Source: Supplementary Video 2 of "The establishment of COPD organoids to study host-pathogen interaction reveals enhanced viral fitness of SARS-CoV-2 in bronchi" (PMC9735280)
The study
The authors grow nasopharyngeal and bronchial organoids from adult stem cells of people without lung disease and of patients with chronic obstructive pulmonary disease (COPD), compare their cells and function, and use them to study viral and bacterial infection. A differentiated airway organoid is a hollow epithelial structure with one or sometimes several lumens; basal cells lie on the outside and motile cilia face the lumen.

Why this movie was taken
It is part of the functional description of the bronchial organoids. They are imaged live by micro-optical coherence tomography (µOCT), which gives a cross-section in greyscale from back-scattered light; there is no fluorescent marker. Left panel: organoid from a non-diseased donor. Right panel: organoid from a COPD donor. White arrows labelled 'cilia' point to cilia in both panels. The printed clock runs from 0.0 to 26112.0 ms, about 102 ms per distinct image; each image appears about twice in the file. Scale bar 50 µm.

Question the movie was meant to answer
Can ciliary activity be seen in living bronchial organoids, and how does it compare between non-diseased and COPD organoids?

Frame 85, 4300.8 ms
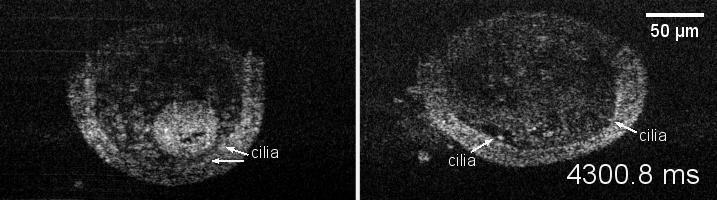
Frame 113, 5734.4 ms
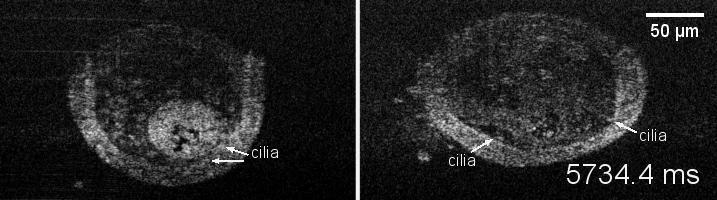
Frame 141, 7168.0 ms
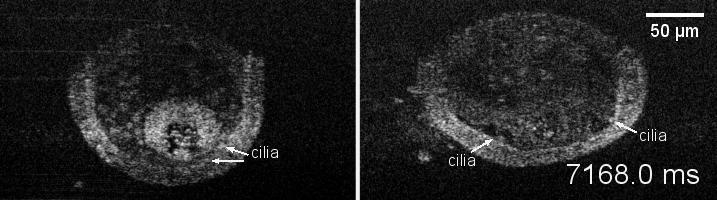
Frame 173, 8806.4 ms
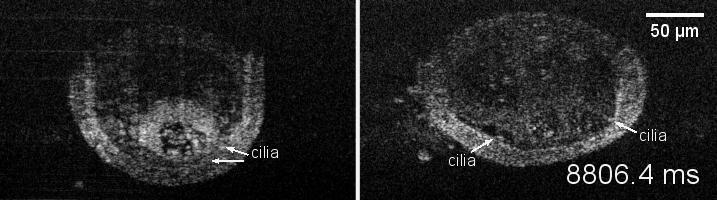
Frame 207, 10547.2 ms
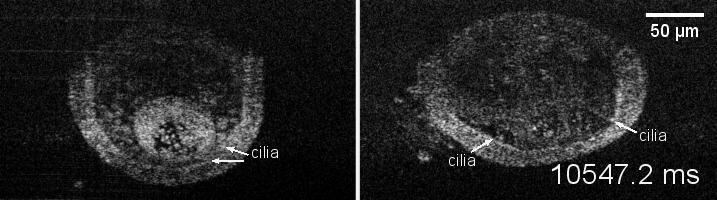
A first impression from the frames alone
The clump is hollow: a dense shell around low-scattering spaces and bright granules, possibly an organoid-like cluster inside the organoid. Seen: cavities appear from about 3.5 s and grow into a core of separate bright granules in dark space within a shell that reaches about 20 µm, similar in thickness and scattering to the outer epithelium. Shell and core travel together, and a rounded ring with a granular core remains at the end. Inference: this could be a detached or infolded piece of epithelium that closed around its own lumen, or a mucus plug enclosing fluid and shed cells. If it is epithelial, its polarity matters: cilia on its outer face could help propel it, while an inner ciliated lumen could stir its own core. The shell was patchy toward the floor around 8 to 9 s, so the identity is open.

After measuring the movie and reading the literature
Drifting lump in airway organoid has cavities inside
In one living lung organoid, a dense lump drifting in the central space has dark pockets and bright grains inside; whether it is a ball of mucus and shed cells (our best guess) or a small piece of living tissue could not be tested.

Untested first: nothing in this movie identifies the clump. It has no stain and one section plane. What follows rests on 1 clump in 1 of 2 µOCT organoids, over 26 s.

What is seen. In the non-diseased organoid a dense body drifts about 44 µm across the lumen. At first it is a solid disc, its centre 1.2 times as bright as its periphery. From about frame 80 dark pockets enter, and in frames 125-215 the centre has 0.54-0.58 of the shell's brightness. Dark area rises from 0-5 µm² to 224-280 µm² while the shell stays 0-8% dark, so the first reader's observation holds. Bright grains lie among the pockets. The shell is about 20 µm thick in mid-movie, close to the 21 µm outer wall and similar in side brightness at equal depth, but it is irregular and weak toward the floor at frames 205-280.

What it may be. A rolling, porous ball of mucus and shed cells is the best guess, about 60%. Its section begins small and solid and widens as cavities come into view, and its texture changes much faster than the stationary wall's even after tracking. In the paper's Fig. 2b, another non-diseased organoid holds a luminal body with a MUC5AC rim, no TP63 signal and no bright actin border. That is a lead: other organoid, fixed, and no general nuclear stain in that panel.

What speaks against it. The end does not mirror the start: the section is still hollow and hardly thinner in its short axis. Core and shell turn by different amounts, 120° and 66°. The inner border has a relative excess at 8-9.7 Hz above the shell in 4 of 6 windows even with jitter removed. The whole organoid shakes at 8.49 and 9.40 Hz and the band ends at the sampling limit, so this neither shows nor excludes cilia. The lumen-facing rim stays below the ciliated floor in 6 of 6 windows. Lack of stirring cannot be used: core grains lose correlation just as free luminal grains do.

An enclosed epithelial vesicle therefore remains possible, about 18%.

The paper prints this clump with cavities in Fig. 2g but comments only on cilia. Nearest outside papers opened describe luminal mucus and its swirl. What is left as new is a measured description of one clump, not an identity or a mechanism.

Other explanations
1. Detached or infolded epithelium around its own lumen: about 18%. For: rounded ring, thickness near 20 µm in mid-movie and wall-like side brightness; raised 8-9.7 Hz power at the inner border. Against: patchy floor side, irregular thickness, a core of scattered grains and gaps instead of one clear lumen; lumen-facing rim with little 8-9.7 Hz power (0.97-1.41 against 1.79-3.19 at the floor, lower in 6 of 6 windows), which speaks only against beating on that outer face.

2. Loose ball of shed cells with little mucus: about 17%. For: cell-sized grains, lobes and lumps late. Nothing here separates it from the best guess.

3. Optical or display artefact: about 2%. Against: dark area changes from 0-5 to 163-301 µm² while the shell stays 0-8% dark, and the pockets move with the clump.

Separate question, section change or real cavity growth: sectioning is favoured by the growing outline, but real change is not excluded by one plane, and the still-hollow end weakens the simplest form of sectioning.

Stirring of the core does not discriminate: the core (0.88, 0.75, 0.59 at 0.26, 0.51, 1.02 s) decorrelates like free grains in the parent's lumen (0.86, 0.76, 0.57), and coarser grains correlate longer than shell speckle anyway.

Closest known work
Nearest: PMC9735280 (source, opened). Fig. 2g shows this clump with its cavities; Fig. 2b a MUC5AC-rimmed luminal body in another organoid. Left as new: only the measurement of the clump's solid-to-hollow section, shell and motion; no new identity or mechanism.
PMC8647008 (opened): mucosal swirl, not seen in organoids from four primary ciliary dyskinesia patients. Same: luminal mucus motion. Differs: no hollow clump in the passages read.
PMC13314865 (opened): bronchial organoids with mucus and moving cilia in the lumen. Differs: no internal structure of a plug in the passages read.
PMC7448433 (opened): bronchospheres; the passage read concerns cilia and lumen loss.
PMC3553101 (abstract only): µOCT of airway epithelium, beat and mucus transport; not organoids.
PMC10191660 (abstract only): dynamic OCT of alveolar organoids with cystic structures; no drifting body in the abstract.
Eight searches gave no match for a hollow drifting luminal body in titles and abstract openings; they do not reach full texts or videos.

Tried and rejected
Otsu segmentation failed once the clump hollowed and touched the floor; replaced by ellipse tracking guided by hand-placed starting ellipses. First rim and halo spectra were empty; redone.

Beating on the clump: not resolved. The organoid side-shakes with lines at 8.49 and 9.40 Hz, about 0.14 px rms. The COPD panel lacks these lines (0.06 px rms), so they belong to this organoid or recording and might themselves come from cilia. Jitter removal left an excess in shell, core and inner border alike. The band sits just under the 9.8 Hz limit, so faster motion may be aliased into it.

Stirring of the core as evidence against an inner ciliated lumen: withdrawn, because free grains in the parent lumen decorrelate at the same rate.

'Shell brighter than wall': withdrawn, the wall patch was averaged over depth; same-depth profiles removed it at the sides.

